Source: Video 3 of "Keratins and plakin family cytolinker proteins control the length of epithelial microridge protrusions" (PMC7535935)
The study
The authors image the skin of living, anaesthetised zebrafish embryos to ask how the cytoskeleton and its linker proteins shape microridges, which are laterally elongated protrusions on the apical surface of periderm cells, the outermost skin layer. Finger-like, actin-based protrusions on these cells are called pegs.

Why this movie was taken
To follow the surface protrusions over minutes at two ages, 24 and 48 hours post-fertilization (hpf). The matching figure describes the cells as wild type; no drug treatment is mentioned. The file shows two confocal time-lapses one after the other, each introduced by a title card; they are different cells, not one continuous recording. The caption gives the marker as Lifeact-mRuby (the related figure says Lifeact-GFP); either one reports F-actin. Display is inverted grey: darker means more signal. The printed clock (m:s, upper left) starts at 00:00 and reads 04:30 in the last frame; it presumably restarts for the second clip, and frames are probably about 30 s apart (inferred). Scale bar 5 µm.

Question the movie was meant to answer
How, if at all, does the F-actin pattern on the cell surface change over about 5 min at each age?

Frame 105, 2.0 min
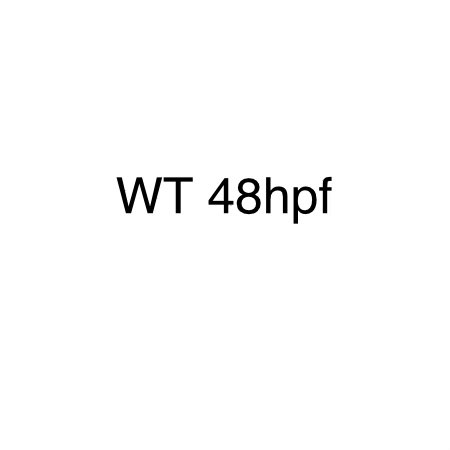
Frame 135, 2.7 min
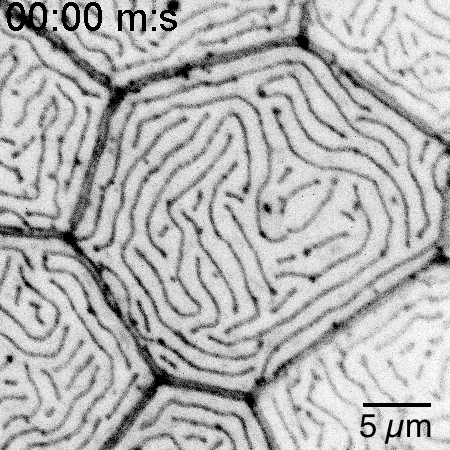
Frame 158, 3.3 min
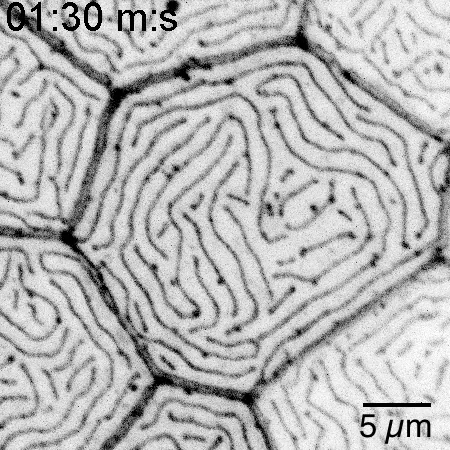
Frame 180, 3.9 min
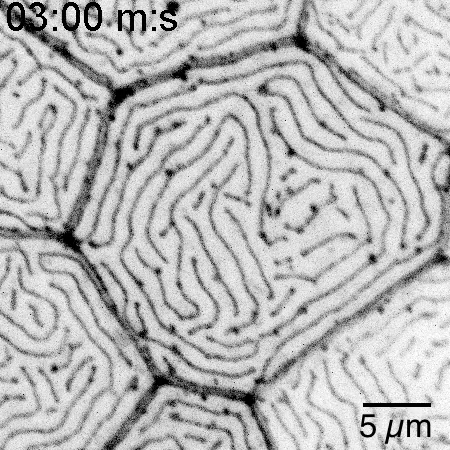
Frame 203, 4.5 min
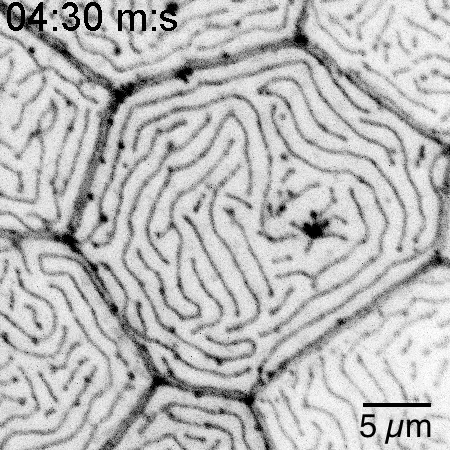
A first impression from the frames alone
A medial F-actin haze condenses into a star-shaped cluster. Seen: at 03:00 the patch holds a curved ridge, rods and small pegs. At 03:30 a diffuse haze appears between them. By 04:00 it is a dense star about 2 µm across with short arms, and it is still there at 04:30, while the surrounding long ridges hardly move. Haze before compaction, with a local signal rise, suggests new cortical actin assembly followed by local contraction (inference). Established: myosin-driven apical contraction is reported to bring pegs together in periderm. A single, very focal star that stays dense for at least 30 s could instead be membrane repair, bulk internalization, a contact from below the cell, or a pedestal-like response to something on the surface. The background explains none of these specifically.

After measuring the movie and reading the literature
Sudden actin star contracts a skin cell's surface
In one fish skin cell, a hazy patch of actin appeared mid-surface within about a minute and shrank into a dense star, drawing nearby ridges slightly inward, while the overall ridge pattern stayed stable.

This rests on one event in one cell, without myosin, membrane, dye or depth data; motor, depth and trigger are untested, and new polymerisation is not shown.

The outermost skin cells of a 48-hour zebrafish carry long, labyrinth-like actin ridges that barely change over five minutes, which is what the movie was made to show. In one cell that stability is locally broken. At 03:00 a sparse medial patch holds a V-shaped ridge, a few pegs and a straight ridge below. At 03:30 a smooth haze fills the gap; by 04:00 it is a dense star, still there at 04:30.

The event is real. Frames are distinct and drift is under 2 px. Signal within 4.4 um rises from 275k to 351k in one step, then stays roughly level while the inner 1.1 um climbs from 73k to 101k. The local gain equals at least 10 um of ordinary ridge and is three times the next largest step in this clip, twice the largest in the other three. Against new assembly, the whole-cell mean does not clearly rise (28.27 to 28.55) while signal away from the star falls about 6%; redistribution, bleaching or slight defocus cannot be separated.

Long ridges hardly move to the eye, but measurement finds convergence: about 5% and 4% area loss per minute in a ring 3-5.5 um out, against -1.7 to +0.5% before, and 6-7% nearer in. The star is the focus of the strongest convergence in the cell from 180 s on. Most follows the haze: -2.7% in the first step, -5.0% in the next. The arms look like captured ridges (inference).

The best reading is local F-actin accumulation followed by contraction. A spontaneous pulse is slightly favoured, but repair of a tiny membrane lesion or a contact response would look similar.

It appears in 1 of 1 WT 48 hpf clip and 0 of 3 other 30-s clips, two of them mutant rescues; Video 2 shows only the division focus by eye. Figure 8A shows the same star as an unlabelled blob, and no discussion of it was found. The nearest opened paper describes mobile actin clusters inside ridges linked to local rearrangement at this age. What is left as new is a haze between ridges collapsing into a star that gathers them. Two relevant periderm contraction papers could not be retrieved. A striking single instance, probably an extreme member of a known class.

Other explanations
1. Small membrane lesion or photodamage response. For: sudden, focal, medial, late in imaging; reviews describe actin at, and in some systems inside, a wound (PMC9497110). Against, weakly: no visible ring or hole, cell intact, no other event in the three other 30-s clips. Not testable without dye or laser dose. About 25%.
2. Response to something on the surface or to a contact from below. For: single focal site. Against: nothing visible, but only one channel. About 10%.
3. Local internalisation or apical pit. For: ridges drawn inward. Depth not testable. About 10%; may accompany contraction.
4. Actin from another depth, or another cell's actin, rising into the plane, or a small focus change. For: signal elsewhere falls about 6% as the star appears. Against: surface ridges stay sharp and converge on the star. About 10-15%.
5. Redistribution of existing actin within the cell, no new assembly. For: whole-cell mean does not clearly rise. Against: the 4.4 um disc gains about 28% in one step, before most of the inward motion, so simple gathering of adjacent ridges is not enough. As a full alternative to assembly about 25%; compatible with contraction.
6. Imaging, compression or display artefact: under 2%.
7. Pre-mitotic or cytokinetic event. Against: ridges elsewhere do not dissolve, unlike PMC4309568. About 2%.
Rivals overlap, so figures do not sum to 100%.

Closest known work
Nearest opened: PMC10238495: high-intensity actin clusters form spontaneously within 48 hpf microridges and their movement goes with local rearrangement; strain measured. Same tissue, age and link between actin clustering and rearrangement. Left as new: a single haze between ridges collapsing into a 2 um star that draws in several ridges.
PMC4309568 (opened): ridges bend, break and rearrange in cells next to an ablated cell, and dissolve before division; no focal star in the passages read.
PMC5316839 (opened): vortices turn into stars and asters in HeLa cells, Arp2/3-driven, not myosin-driven; similar shape, different cell and origin.
PMC7043108 (opened): medial apical actomyosin pulses in epithelia; same general kind, not microridge cells.
PMC9497110, PMC8509258 (opened): single-cell wound actin repair, a rival mechanism.
PMC6704121 (opened): Arp2/3-containing puncta and microridges; no star in the passages read.
Not read: van Loon 2020 and 2021 (periderm cortical contraction; myosin minifilaments and ridge rearrangement), not found by search and known only by citation. They could already contain this.

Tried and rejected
Repeated or spliced frames: rejected. Drift: under 2 px, smooth. Saturation: present in the core, so local gain is a lower bound. Simple gathering of adjacent ridges: insufficient for the 4.4 um disc total. Cell-wide redistribution: NOT rejected. Bleaching or a small focus change hiding a net gain: not separable. Global tissue motion as source of convergence: rejected by control centre and grid. Repeat search with a detector that does find the star: no second event in the three other 30-s clips; Video 2 detector hits not followed up. Optic flow inside the haze breaks brightness constancy, which also contaminates the 20-60 px ring; the 40-75 px ring is the cleaner test.

